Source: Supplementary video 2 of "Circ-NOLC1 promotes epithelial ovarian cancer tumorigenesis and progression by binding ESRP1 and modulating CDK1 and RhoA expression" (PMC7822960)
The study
The authors raise or lower circ-NOLC1, a circular RNA formed from exons 1–4 of the NOLC1 precursor RNA, in human ovarian cancer cell lines and test proliferation, colony formation, apoptosis, migration and invasion, as well as tumour growth in nude mice.

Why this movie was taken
It belongs to the migration tests in A2780 cells. The cells filmed carry a short hairpin RNA against circ-NOLC1 (sh-circ-NOLC1); a companion movie shows the control (sh-NC). Cells were plated at 40,000 per well in a 96-well plate, scratched with an AutoScratch tool, rinsed with PBS and given serum-free medium, then imaged in a Cytation 5 reader at 37 °C and 5% CO2. Single panel, greyscale transmitted light, with no fluorescent marker described. One image every 30 min; the printed clock runs from 0:00:00 to 42:00:01 (h:min:s). Scale bar 1000 µm.

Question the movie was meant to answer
How do A2780 cells with circ-NOLC1 knocked down behave at the edges of a scratch and in the gap over about 42 h, for comparison with control cells?

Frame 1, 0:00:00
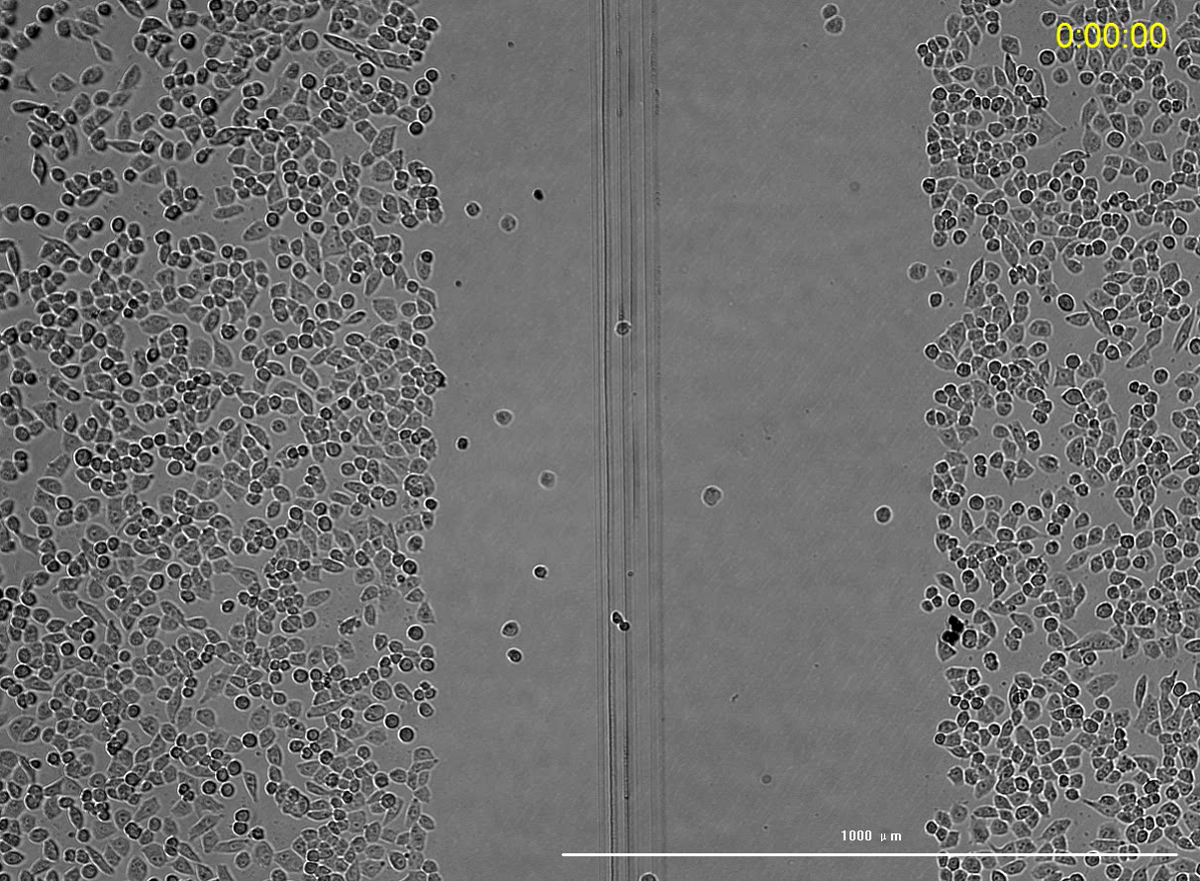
These A2780 ovarian cancer cells have just lost their neighbours along a scratch about 0.8 mm wide, and the two fronts facing bare plastic have not yet responded. Closing such a gap normally requires edge cells to push out actin-driven lamellipodia, grip the substrate through integrins and pull forward by myosin contraction, while cells behind follow, spread or divide. A2780 cells generally hold each other loosely, so they may advance as individuals more than as a sheet. Serum-free medium limits growth-factor drive and proliferation without abolishing division, so gap filling will mostly, but not purely, report motility. The hairpin lowers circ-NOLC1, and the test is whether that changes this movement; only the sh-NC companion movie can show the difference.

For now the margins are straight and without obvious broad protrusions. Behind them the layer is dense but not sealed: polygonal and spindle-shaped attached cells mix with many rounded ones, and bare substrate shows between clusters. The rounded cells could be weakly spread, recently disturbed by scratching and rinsing, mitotic or dying; one frame cannot separate these. About a dozen and a half mostly round cells lie isolated in the gap, probably dislodged or left behind rather than migrated. The tool also grooved the plastic mid-gap, which might later guide or hinder cells.

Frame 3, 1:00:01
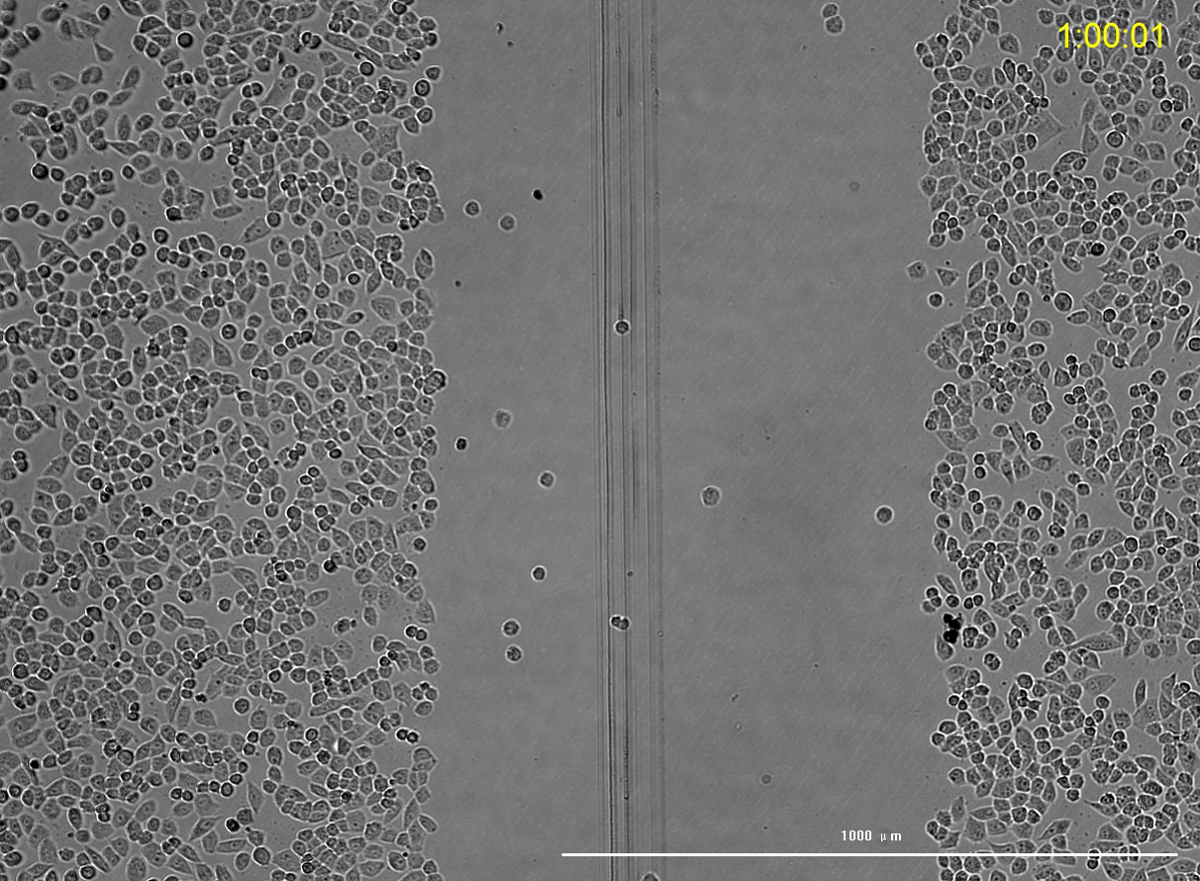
The A2780 layer is still settling rather than invading: in the first hour both fronts stay where the scratch left them, the gap unchanged at about 0.8 mm, with no broad lamellipodia or leader cells in it. Within the layer, many cells that looked compact and dark appear paler and more polygonal, but the whole field pales together at 0:30 and partly darkens again by 1:00, as a focus change would make it do. Re-spreading after the rinse, as cells rebuild adhesions, is likely but not shown by this change, so the cause of the early rounding stays open. Individual cells shift by little more than a fraction of their own diameter.

The isolated cells in the gap remain rounded and nearly stationary, as disturbed or slowly spreading cells would. This supports their having been left behind, but does not mean they are damaged. An hour's lag is common in scratch assays while edge cells polarise, so this stillness cannot yet be attributed to circ-NOLC1 loss.

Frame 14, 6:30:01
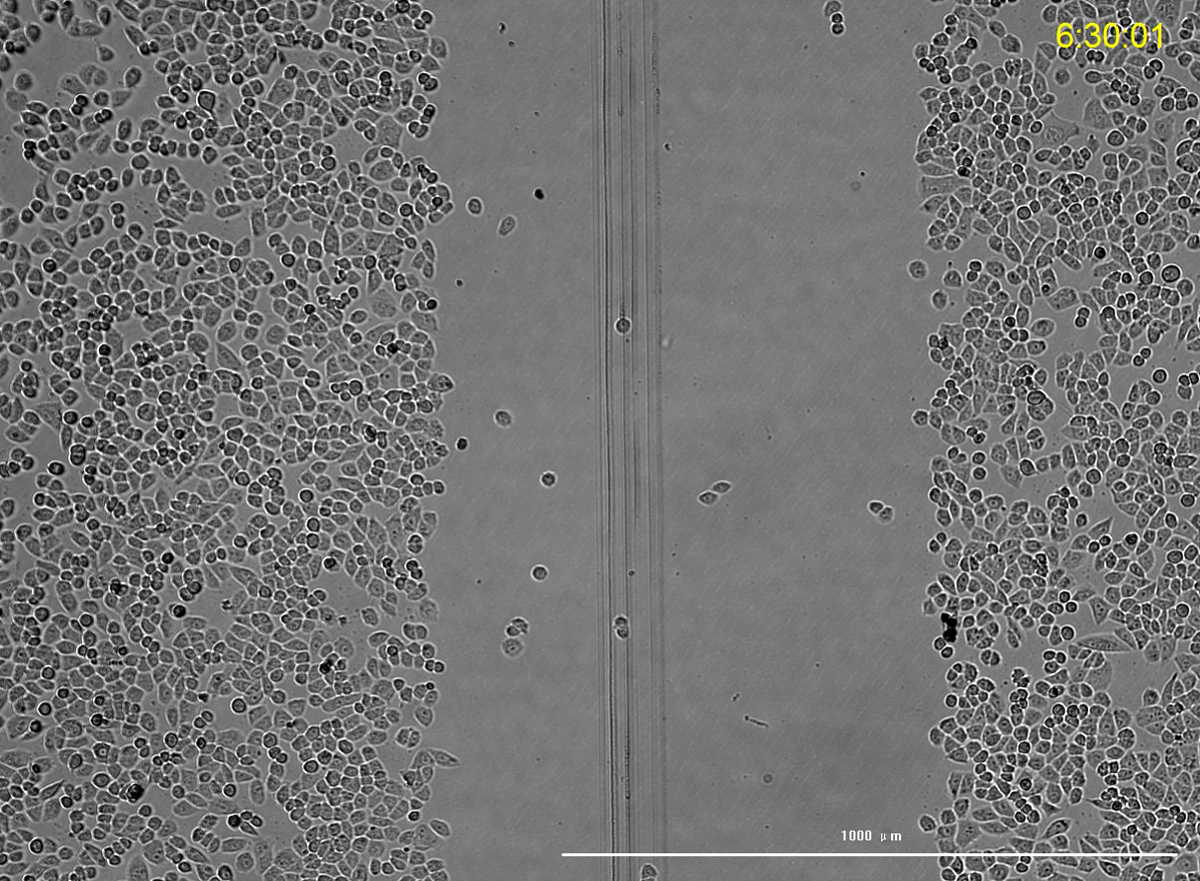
The knockdown cells are dividing more visibly than they are invading. In the gap, where single cells can be followed, one rounded at 2:00 and was a pair by 2:30; its daughters have since elongated but still touch. Another near the opposite front rounded at 2:30 and was two by 3:00; the daughters then packed into one dark ball until about 4:30 and spread side by side from 5:00. Two small groups also gained a cell. Some stranded cells are therefore viable and attached. Behind the fronts, more small, closely paired cells now fill spaces, probably partly through division. Cells already past the G1 restriction point can complete mitosis without serum, so proliferation may contribute to later closure.

The fronts have moved by roughly a cell diameter at most, with only occasional tapered edge cells reaching out. Crowding has therefore not yet become sustained outward migration, though the cause cannot be assigned to circ-NOLC1 loss without sh-NC.

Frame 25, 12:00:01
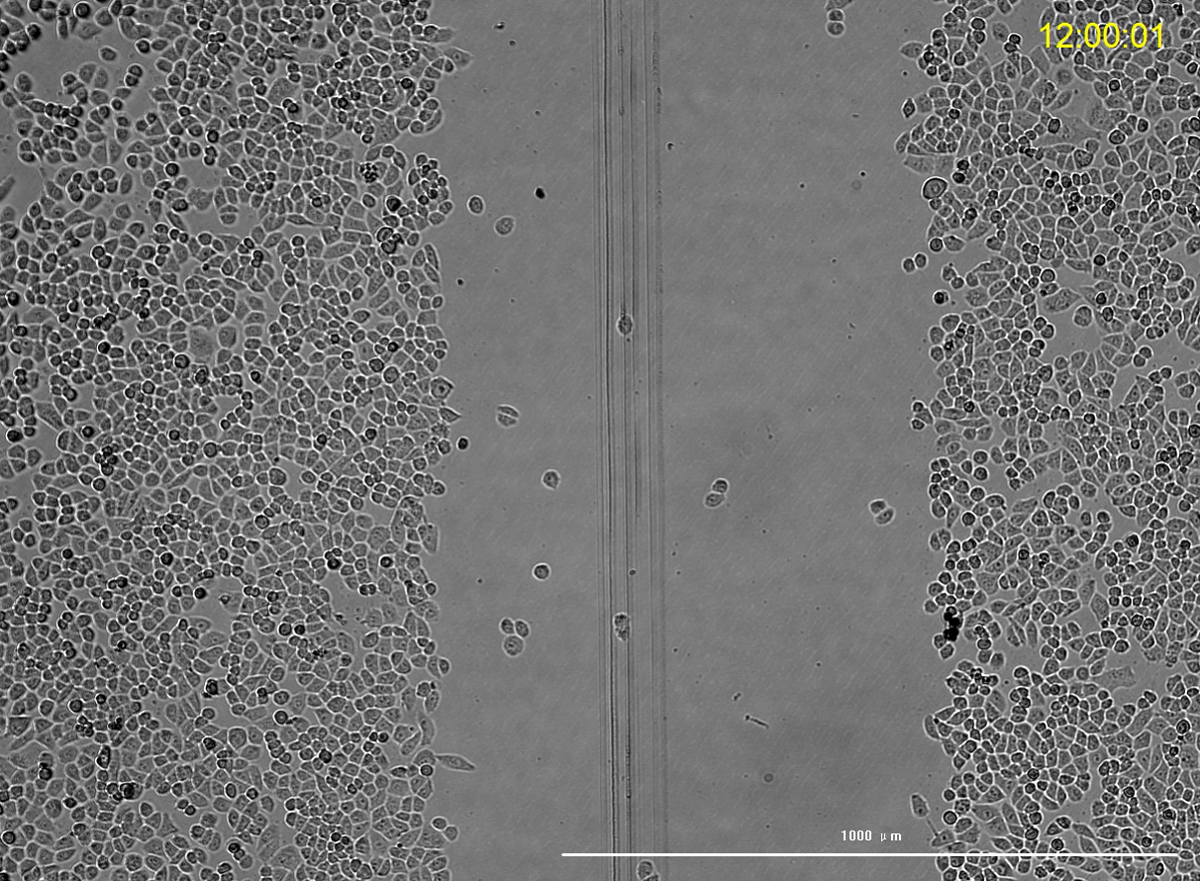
The knockdown cells are still spending their activity on filling the layer rather than entering the wound. Behind both fronts, small closely apposed cells now occupy much of the plastic that was bare at 6:30, and cell outlines meet more continuously. Division contributes: one stranded gap cell became a pair by about 8:30, and two single cells at the sparser front are now pairs. Local spreading and sideways shuffling probably do the rest.

The gap remains close to 0.8 mm wide. A spindle-shaped edge cell has slid out by about 30 µm, and a few cells on the opposite front protrude similarly, but neighbours do not follow as a sheet. This suggests weak directional migration rather than immobility, and twelve hours is long for a simple polarisation lag. Serum-free medium could contribute, so circ-NOLC1's share still needs sh-NC.

The first pair of gap daughters stays in contact, so open plastic alone does not make them disperse. One cell near the edge looks blebbed, possibly apoptotic.

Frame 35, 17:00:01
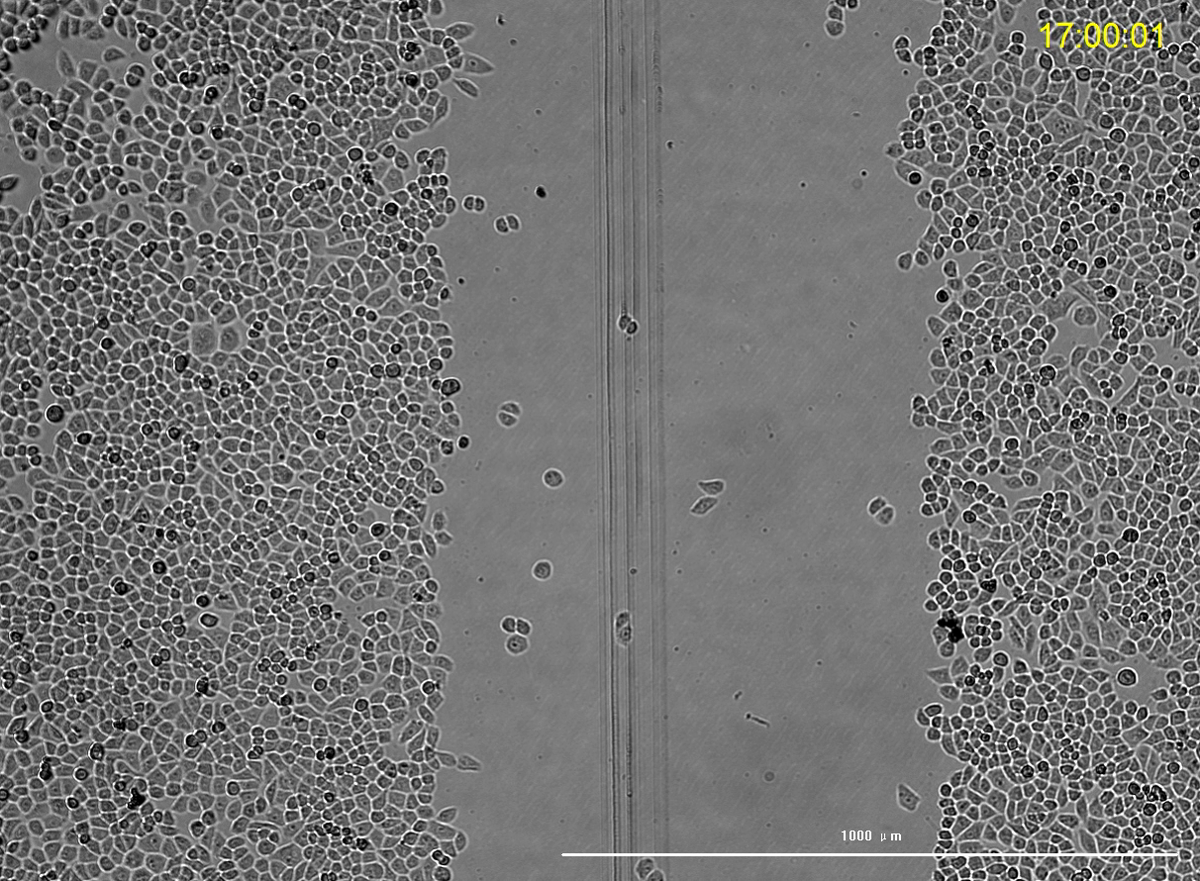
The knockdown cells keep dividing and packing together, but they still barely invade. Three single cells in the gap became pairs: one near the front and one on the groove by about 13:30, and another near the front by 14:30. Divisions this late without serum fit cells that were already committed to the cycle, though A2780 cells may also sustain some growth-factor-independent cycling. Behind the fronts, the layer is now close to a continuous cobblestone, with fewer bare patches.

The gap has narrowed only slightly and unevenly. Several tapered cells now protrude from one front, while part of the opposite front has advanced about 20 µm and a spindle-shaped cell there has drifted clear of its neighbours. Migration is therefore beginning as individual excursions rather than sheet movement. Most gap cells stay almost where they were despite open plastic around them, so restraint by neighbours alone cannot explain the slow invasion; weak polarity or traction is probably involved.

The first pair of gap daughters, in contact since birth, has elongated and now touches only narrowly, so their contact is loosening.

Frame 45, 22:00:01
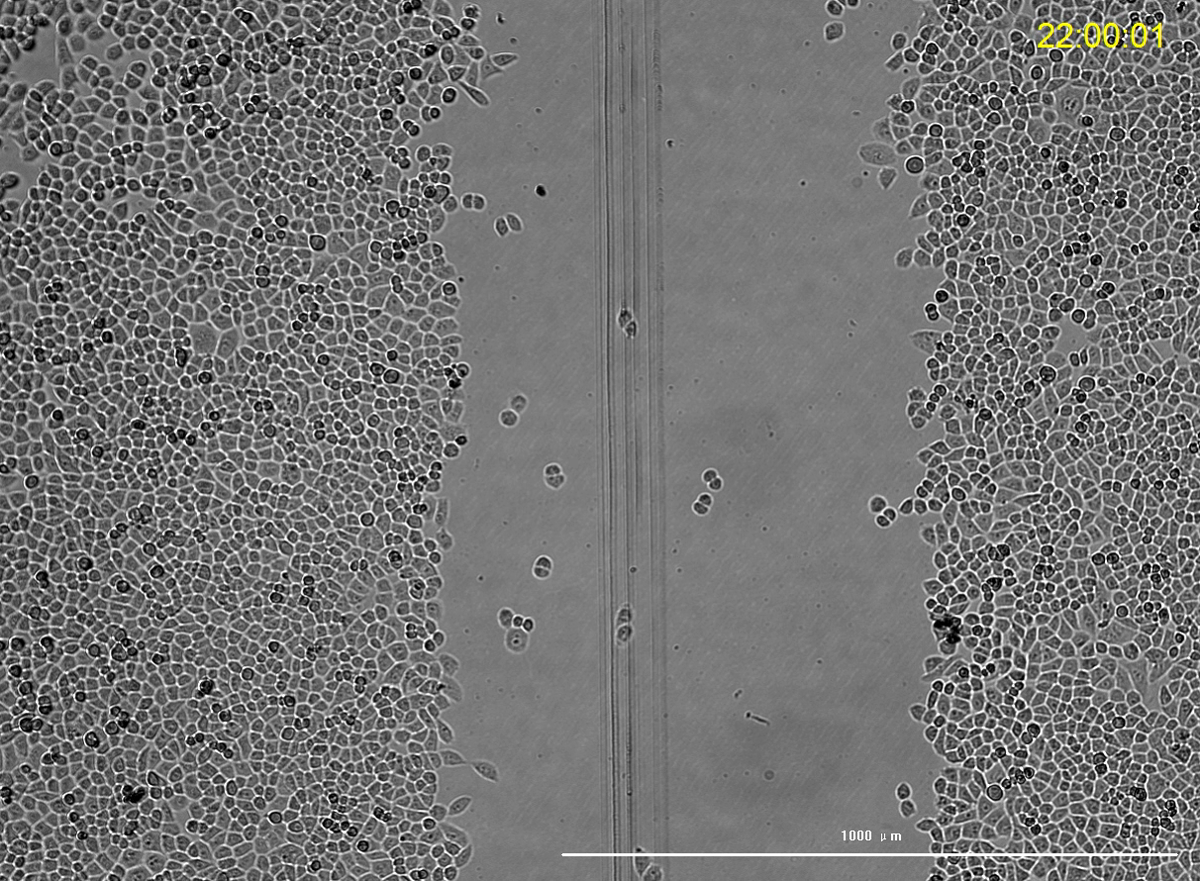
The knockdown cells are cycling, not just finishing divisions begun before the scratch. The two gap daughters born by 2:30 rounded up at 19:00 and 19:30 and are clearly four cells by 22:00, so mitotic rounding recurred after about 17 h in serum-free medium. One cell of the pair born by 3:00 near the opposite front also divided, by 21:00, about 18 h after its birth. This corrects my emphasis on cells already committed at the start: these daughters passed through G1 here, probably on autocrine or carried-over growth signals. Two single gap cells have also become pairs, as has the spindle-shaped cell that had drifted clear of its front, so moving out did not stop it cycling.

Behind the fronts, added cells have filled most remaining bare patches, yet crowding still produces little outward movement. A few tapered or broadly spread edge cells have advanced about 30–40 µm, one trailing a thin tail, while the gap is still about 0.75 mm wide. Proliferation without effective directional migration fits best, but only sh-NC can tie this to circ-NOLC1.

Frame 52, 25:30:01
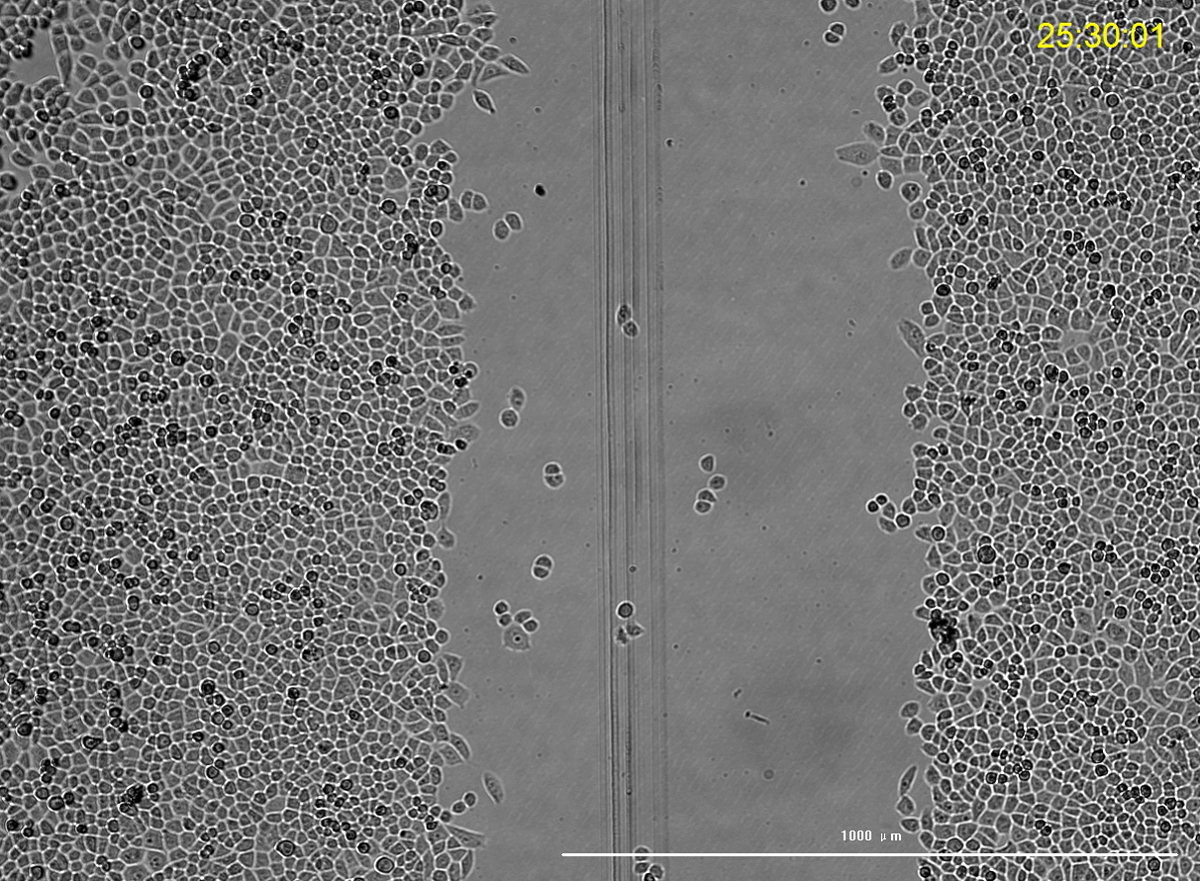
The knockdown cells are alternating between crawling and dividing, which works against sustained invasion because a mitotic cell must dismantle its focal adhesions (PMC9106588) and lose its polarity. One tapered edge cell rounded up near 24:00 and is now a small compact pair, while a daughter of the cell that had left the opposite front has stretched back into a spindle. Behind the wound, an unusually large, flat cell rounded up at 25:00 and has lost that shape by 25:30, probably by dividing. Four separate cells in the gap also divided between about 23:00 and 24:00.

The motile machinery is clearly present: the spindle cell that trailed a tail has released it and moved about 35 µm, and a broad edge cell opposite has pushed its tip forward by about 40 µm, roughly 10 µm/h. Yet their neighbours do not follow, and the gap narrows only to about 0.72 mm. Infrequent, uncoordinated polarisation fits better than a general inability to crawl; circ-NOLC1's share still needs sh-NC.

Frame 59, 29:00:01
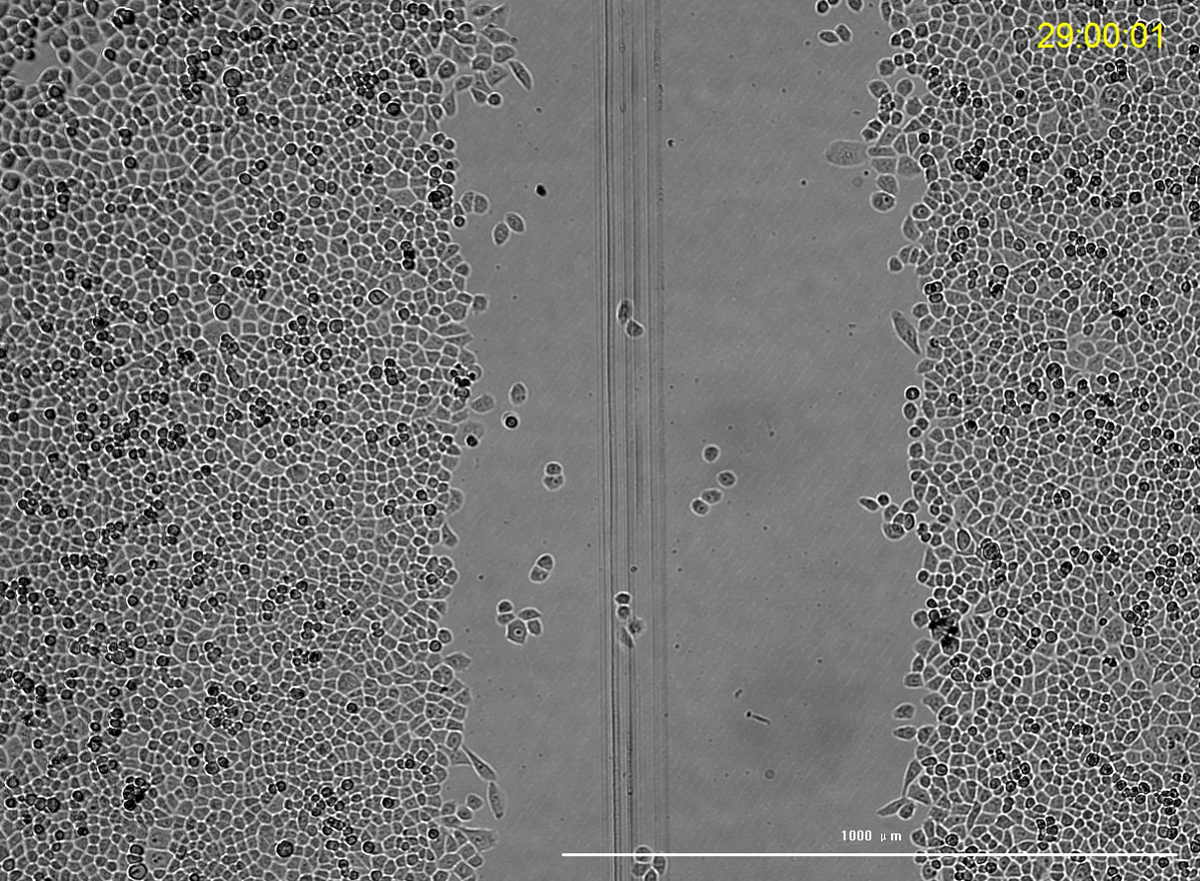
The knockdown cells keep trading movement for division. A tapered cell at one front rounded up by about 26:30 and is a compact pair by 27:00, losing its forward shape just as an earlier edge cell did. A rounded cell on the groove also became two, while a member of a gap pair has darkened and rounded by 28:30–29:00, probably entering mitosis. Inside the layer, a large flat cell rounded by 27:00 and stayed so until at least 28:30, which could be a delayed mitosis in a polyploid cell.

Crawling remains sporadic. The broad edge cell's tip gained only about 15–20 µm, roughly half its earlier speed. Near the other front, however, a second spindle cell has stretched out behind the detached one, qualifying my statement that neighbours do not follow: loose following occurs, but locally. The four related gap cells have drifted apart by about a cell diameter at most, so open space and weak contact still do not produce persistent migration.

